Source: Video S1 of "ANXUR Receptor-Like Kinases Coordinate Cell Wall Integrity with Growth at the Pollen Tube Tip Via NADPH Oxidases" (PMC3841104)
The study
The authors work on Arabidopsis pollen tubes, which elongate at their tip, and test what the ANXUR receptor-like kinases ANX1 and ANX2, found in the plasma membrane at the tip, do in pollen tube growth and cell wall integrity. They compare lines carrying extra ANX-YFP in a wild-type background (over-expression) with lines where the fusion replaces the missing proteins.

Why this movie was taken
It is part of the description of the over-expression lines. It shows one pollen tube grown in vitro, over-expressing ANX1-YFP in a wild-type background; which line is not stated. Top: bright-field. Middle, green: ANX1-YFP fluorescence. Bottom, red: FM4-64, a lipophilic dye that labels the plasma membrane and is taken up by endocytosis (2 µM, applied for 5 min before imaging). The focal plane was adjusted between frames to keep the membrane at the tip in focus, so some changes may come from refocusing. 13 frames, 40 s apart, with the clock running from 0 to 480 s. Scale bar 5 µm.

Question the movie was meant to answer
What happens over time to the shape and position of the plasma membrane at the tip of a pollen tube over-expressing ANX1-YFP?

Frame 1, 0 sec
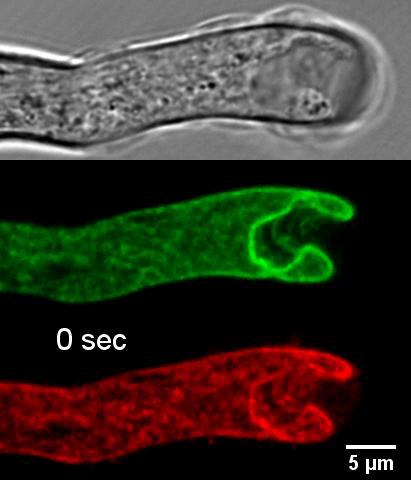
A pollen tube is a single cell that elongates only at its apex. Turgor stretches a soft, pectin-rich wall there while secretory vesicles fuse with the plasma membrane, delivering new membrane and wall material, and endocytosis retrieves the excess. Secretion therefore has to stay matched to wall extension. ANX1, a receptor-like kinase of the tip membrane, is thought to help coordinate the two; the tube here carries extra ANX1-YFP on top of its own ANX1 and ANX2, which tests what too much of it does.

The balance already looks lost. Instead of lining the apical dome, the plasma membrane folds back several micrometres into the cell, traced by both ANX1-YFP and FM4-64, and two lobes of cytoplasm flank the pocket, one holding visible granules. Bright-field shows a rounded, apparently continuous wall still capping the tube, so the cell has not burst. The smooth, organelle-poor pocket is probably filled with secreted wall material, though neither marker reports wall composition. Faint labelled strands inside it may be trapped membrane or folds crossing the focal plane. Simple plasmolysis could also detach membrane from wall, but the membrane stays against the shank, favouring a tip-specific process. One frame cannot show whether the pocket is still deepening.

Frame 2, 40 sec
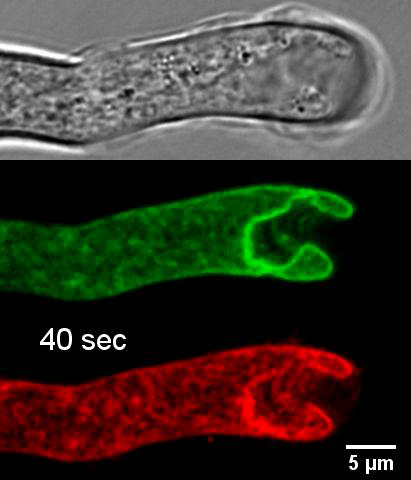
The pocket appears to be deepening while the tube itself stays put. Its floor has moved about half a micrometre back into the cell, in both ANX1-YFP and FM4-64, whereas the ends of the flanking lobes and the wall cap have not advanced. That is a small step that refocusing could mimic, so it needs the next frames. If real, it suggests secretion is still delivering membrane and wall material without wall expansion to use it, so the surplus pushes the membrane inward.

The floor is also the site of strongest change: its ANX1-YFP band is thicker, and FM4-64 has become much brighter there and toward the base of the lower lobe. Vesicles docking or being retrieved at this displaced membrane, or extra folds piling up, could each explain it, as could a slanted optical section. The cell is alive and active, since granules have rearranged in the shank and lower lobe, probably by cytoplasmic streaming.

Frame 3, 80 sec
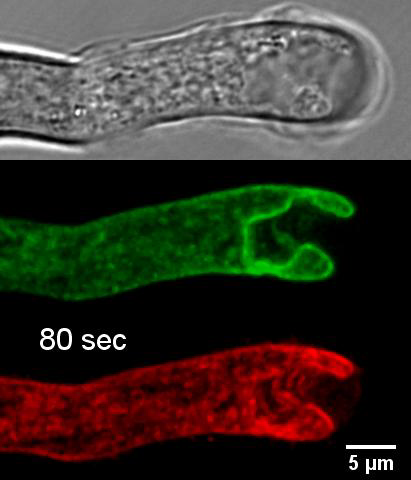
The invagination has nearly held its position over these 40 s. The ANX1-YFP-labelled pocket floor lies only 0.1 to 0.2 µm farther back, and neither the lobe tips nor the wall cap has advanced, so the tube is still not elongating and inward displacement is at most slow. The floor is thinner and straighter in ANX1-YFP, and its strong FM4-64 signal has faded and spread.

The two markers no longer coincide there. Along part of the floor FM4-64 peaks about 0.7 to 0.8 µm ahead of the ANX1-YFP membrane, close to where the floor stood at 0 s. The bright, thick band at 40 s may therefore have been two layers lying together, the living membrane and a dye-binding layer it is now leaving behind, although a changed focal plane could also alter it. Deeper in the pocket, the curved strand from the lower lobe persists in both markers, and FM4-64 also shows nested arcs beside the upper lobe. These are probably membrane-derived sheets or folds among secreted wall material; one section cannot show whether they are still attached. Granules have again rearranged in the shank and upper lobe, so the cytoplasm remains mobile despite the stalled tip.

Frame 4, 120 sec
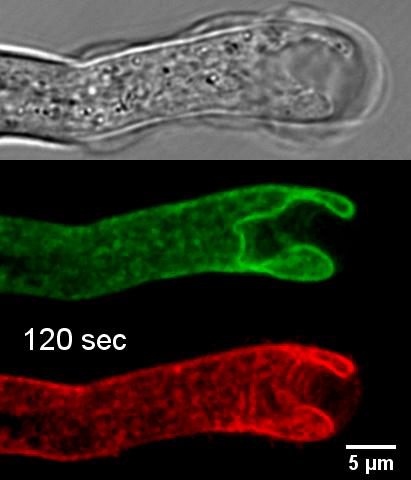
The tip membrane has moved inward again while the tube still fails to elongate. The ANX1-YFP-labelled pocket floor lies about 1 µm farther back at its upper corner but only 0.3 to 0.4 µm in its middle, so it is now kinked instead of straight, whereas both lobe tips hold their positions and the wall cap does not advance. With the step seen at 40 s, this strengthens the case for deepening, as expected if secretion continues against a wall that is not yielding. However, bright-field focus has clearly shifted, so part of this large corner step may reflect a different slice through a curved pocket.

FM4-64 follows the floor only weakly, and its clearest line is a straight strand about 1 µm ahead of the floor's middle, close to where the membrane lay at 0 s. The strand also carries some ANX1-YFP, so it probably is membrane shed or left behind as the floor withdrew. Nested arcs nearer the apex keep the places they had at 80 s, which suggests similar layers already fixed in the deposit. The ANX1-YFP strand beside the lower lobe is shorter and fainter, so its connection remains uncertain. Dim patches in the shank in both labels may be vacuoles moved by streaming.

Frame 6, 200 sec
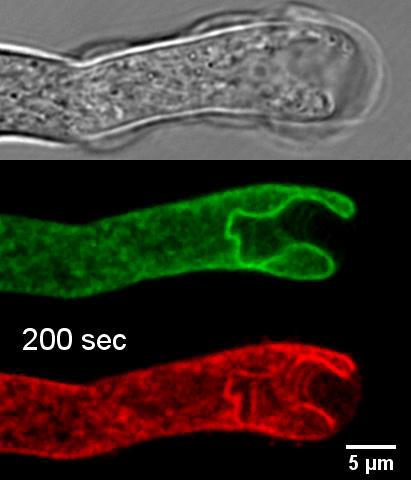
The tip membrane keeps retreating into the cell while the tube stays stalled. Over 80 s the front of the pocket floor moves back about 0.7 µm and its lower half about 0.5 µm. The part just below the upper corner moves most, about 1.3 µm, first near the corner and then lower down, so the kink widens into a sharp step in ANX1-YFP. FM4-64 now follows the same stepped outline, so both markers place the membrane there. The lobe tips and wall cap have not advanced.

The straight FM4-64 strand in the pocket stays in place as the floor withdraws, widening their gap from roughly 1 to 1.6 µm at mid-height. A simple focal shift explains this less easily, and it supports the idea that membrane or dye-binding material was left in secreted wall. The strand's ANX1-YFP fades to about half its earlier contrast while its FM4-64 strengthens. That would fit a detached membrane losing its receptor or its YFP fluorescence as it ages in the wall, though this is a guess. Nested arcs nearer the apex persist and may record earlier retreats. Uneven retreat could reflect locally concentrated secretion, though vesicle fusion is not resolved. Granules still rearrange, so the cytoplasm remains active.

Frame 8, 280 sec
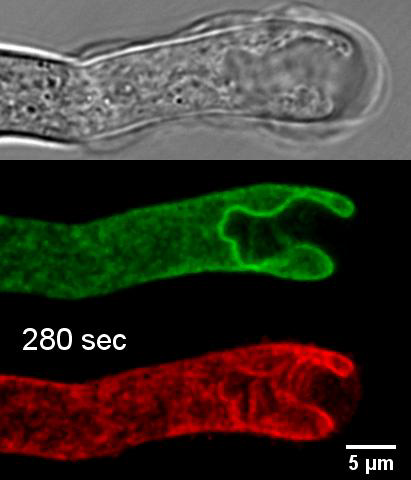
The tip membrane keeps sinking into the stalled cell, now mainly as a rounded bulge at the upper part of the pocket floor. There ANX1-YFP shows it retreating another 0.7 µm or so over the 80 s, about 0.5 µm in the first half and 0.2 µm in the second, while the floor's lower end stays nearly anchored and the lobe tips do not advance. The retreat is therefore persistent but uneven at this time scale, although differences of a few tenths of a micrometre could be focal. Bright-field now shows the smooth pocket bordered by granular cytoplasm at about the same place, so organelles are excluded from it.

The straight FM4-64 strand again stays put as the floor withdraws, as expected if it is held in secreted material. The sharp step has rounded out, perhaps because added membrane and wall material are pushing the floor inward locally; neither exocytosis nor wall composition is measured here. FM4-64 is fainter on the floor but still coincides with ANX1-YFP there. The fainter dye and a more filled-in lower lobe probably reflect a different focal slice, which limits how exactly the displacement can be read.

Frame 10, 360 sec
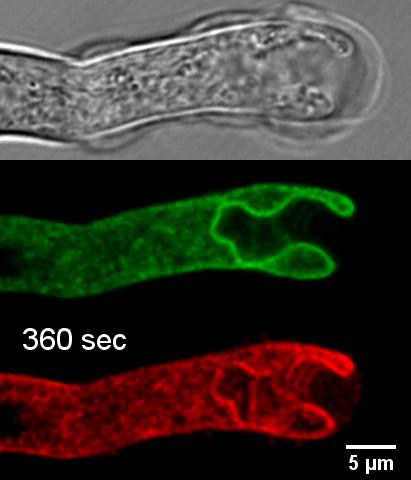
The tip membrane is still withdrawing into the stalled cell at about the same average pace. The rounded upper part of the pocket floor moves back about 0.8 µm over these 80 s, in two equal steps, while its lower end stays nearly anchored and the lobe tips and wall cap do not advance. FM4-64 follows the same outline as ANX1-YFP, so the displaced floor is well supported as plasma membrane.

The straight FM4-64 strand again stays put as the gap widens, so the pocket is not simply sliding backward as a unit. The bulge now also presses toward the upper shank, thinning the cytoplasm that leads to the upper lobe from about 1.3 to 1 µm. The lower lobe remains a teardrop, and its base has narrowed from about 2 to 1.5 µm. Continued local secretion could squeeze both necks, but one optical section cannot show whether either lobe is becoming isolated. Granules in the shank have again rearranged completely, so streaming continues behind the retreating membrane.

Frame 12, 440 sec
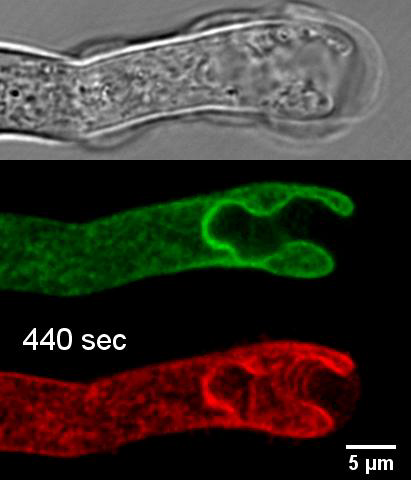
The tip membrane retreats further into the stalled cell at an unchanged pace: the front of the bulge moves back about 0.8 µm, split nearly evenly between the two 40 s steps. The main change is on the bulge's lower flank, which gives way by about 1.5 µm, most of it in the last 40 s. The ANX1-YFP floor has thereby swollen into a smooth, rounded bulge that meets its nearly anchored lower end at a shelf. This shape would fit continued addition of membrane and wall material, spreading downward from the upper floor, against a wall cap that still does not advance.

Both markers now show a brighter floor than at 400 s. Vesicles accumulating or fusing there could do this, but the similar brightening at 40 s did not last and a slanted section remains possible.

The straight FM4-64 strand again stays put, now almost 5 µm from the floor, and the nested arcs near the apex also persist. Both suggest membrane or dye-binding material fixed in the deposit as the living membrane backs away. The necks to both lobes are little more than 1 µm wide, without visible separation.

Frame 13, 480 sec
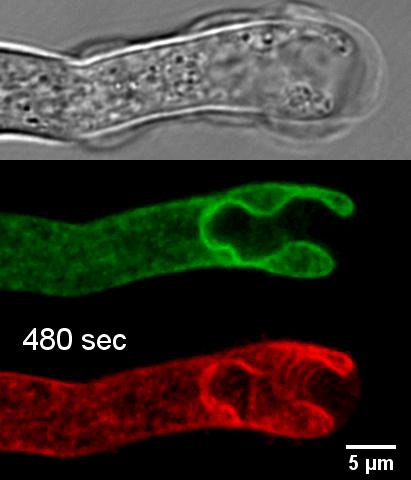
The tip membrane is still backing into the stalled cell at close to the same pace. The front of the ANX1-YFP floor retreats about 0.3 µm in these 40 s, a step small enough to be partly focal, while the lower flank of the bulge gives way by a further 0.7 µm. The lobe tips and wall cap still have not advanced.

The straight FM4-64 strand gives a fixed reference inside the deposit: its gap from the front of the bulge has grown from about 2 µm at 120 s to about 5 µm. Focus in bright-field has changed little over that time, so this sustained, one-way movement is hard to explain by refocusing. It fits secretion continuing without wall extension, so that the membrane invaginates while the deposit builds up behind a non-yielding cap. The strand has by now lost most of its ANX1-YFP but kept its FM4-64, unlike the living membrane, which still shows both.

The floor stays thick and fairly bright in both markers for a second frame, consistent with membrane or vesicles accumulating there, though fusion itself is not resolved. Granules have rearranged in the shank and both lobes, so the cytoplasm remains mobile and the cell has not burst.

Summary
Pollen tubes grow when turgor stretches the soft apical wall while vesicle fusion supplies membrane and wall material; endocytosis retrieves surplus membrane. In this ANX1-YFP over-expressor, these processes appear uncoupled. By 0 s the tip plasma membrane is already folded inward between two lobes of cytoplasm, beneath a continuous wall cap. Over 480 s neither the cap nor the lobe tips advance, yet the front of the pocket floor retreats about 5 µm, averaging roughly 0.6 µm per minute. The floor is nearly straight at 80 s, kinked at 120 s and stepped by 200 s. From 280 s its upper part bulges into the shank while its lower end stays almost fixed, and by 440 s the bulge is smoothly rounded. FM4-64 strands remain behind as the membrane withdraws. Granules keep moving and the cell does not burst. Continued secretion into a non-yielding wall probably fills the pocket and displaces the membrane. Other work attributes retraction and invagination in ANX1 over-expressors to over-active exocytosis and pectin build-up at the tip (PMC11591785), but this movie measures neither secretion nor wall composition.

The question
The tip plasma membrane does not form an advancing dome. It is invaginated from the start and moves progressively backward, unevenly, ending as a rounded pocket behind a stationary cap. The movie answers the descriptive question clearly for this tube: compare 0, 200, 360 and 480 s, where ANX1-YFP shows the floor and FM4-64 broadly agrees from 200 s. Refocusing makes individual steps of half a micrometre uncertain, and the largest, about 1 µm at the upper corner by 120 s, coincides with a focus change. It does not explain the net retreat: more than 3 µm of it follows 120 s, past a fixed strand and with little further change in bright-field focus. The movie does not show how invagination began, or that extra ANX1 causes it. In the paper's companion movies, over-expressing tubes keep a membrane-lined dome over one to two minutes and creep forward at about 1 µm per minute, while complemented tubes advance several times faster. Not every over-expressor is therefore invaginated at a given moment, and the frequency needs many tubes.

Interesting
1. FM4-64 strands in the deposit may record former membrane positions. The straight strand lies within about 0.3 µm of where the floor stood at 0 s and separates from it between 80 and 120 s; nested arcs already lie nearer the apex and do not move. The strand loses most of its ANX1-YFP while keeping FM4-64. Moderately confident that they are fixed remnants; periodic shedding is a guess, since the later 3 µm of retreat leaves no comparably bright strand. Test with electron tomography, wall stains and pulsed FM dyes.

2. Retreat becomes local: the upper floor bulges while the lower end hardly moves after 200 s. Secretion may be focused there, or the membrane may be tethered below. The asymmetry is fairly certain, its cause is not. Test by imaging exocyst or RabA4 markers, bleaching ANX1-YFP at the floor, and labelling actin.

3. The lobes persist on necks that narrow to little more than 1 µm, still holding granules. They may remain continuous with the shank and trapped by surrounding deposit. Visible persistence is certain, continuity is not. Test with z-stacks and by photobleaching a cytosolic fluorescent protein in one lobe to see whether it refills.

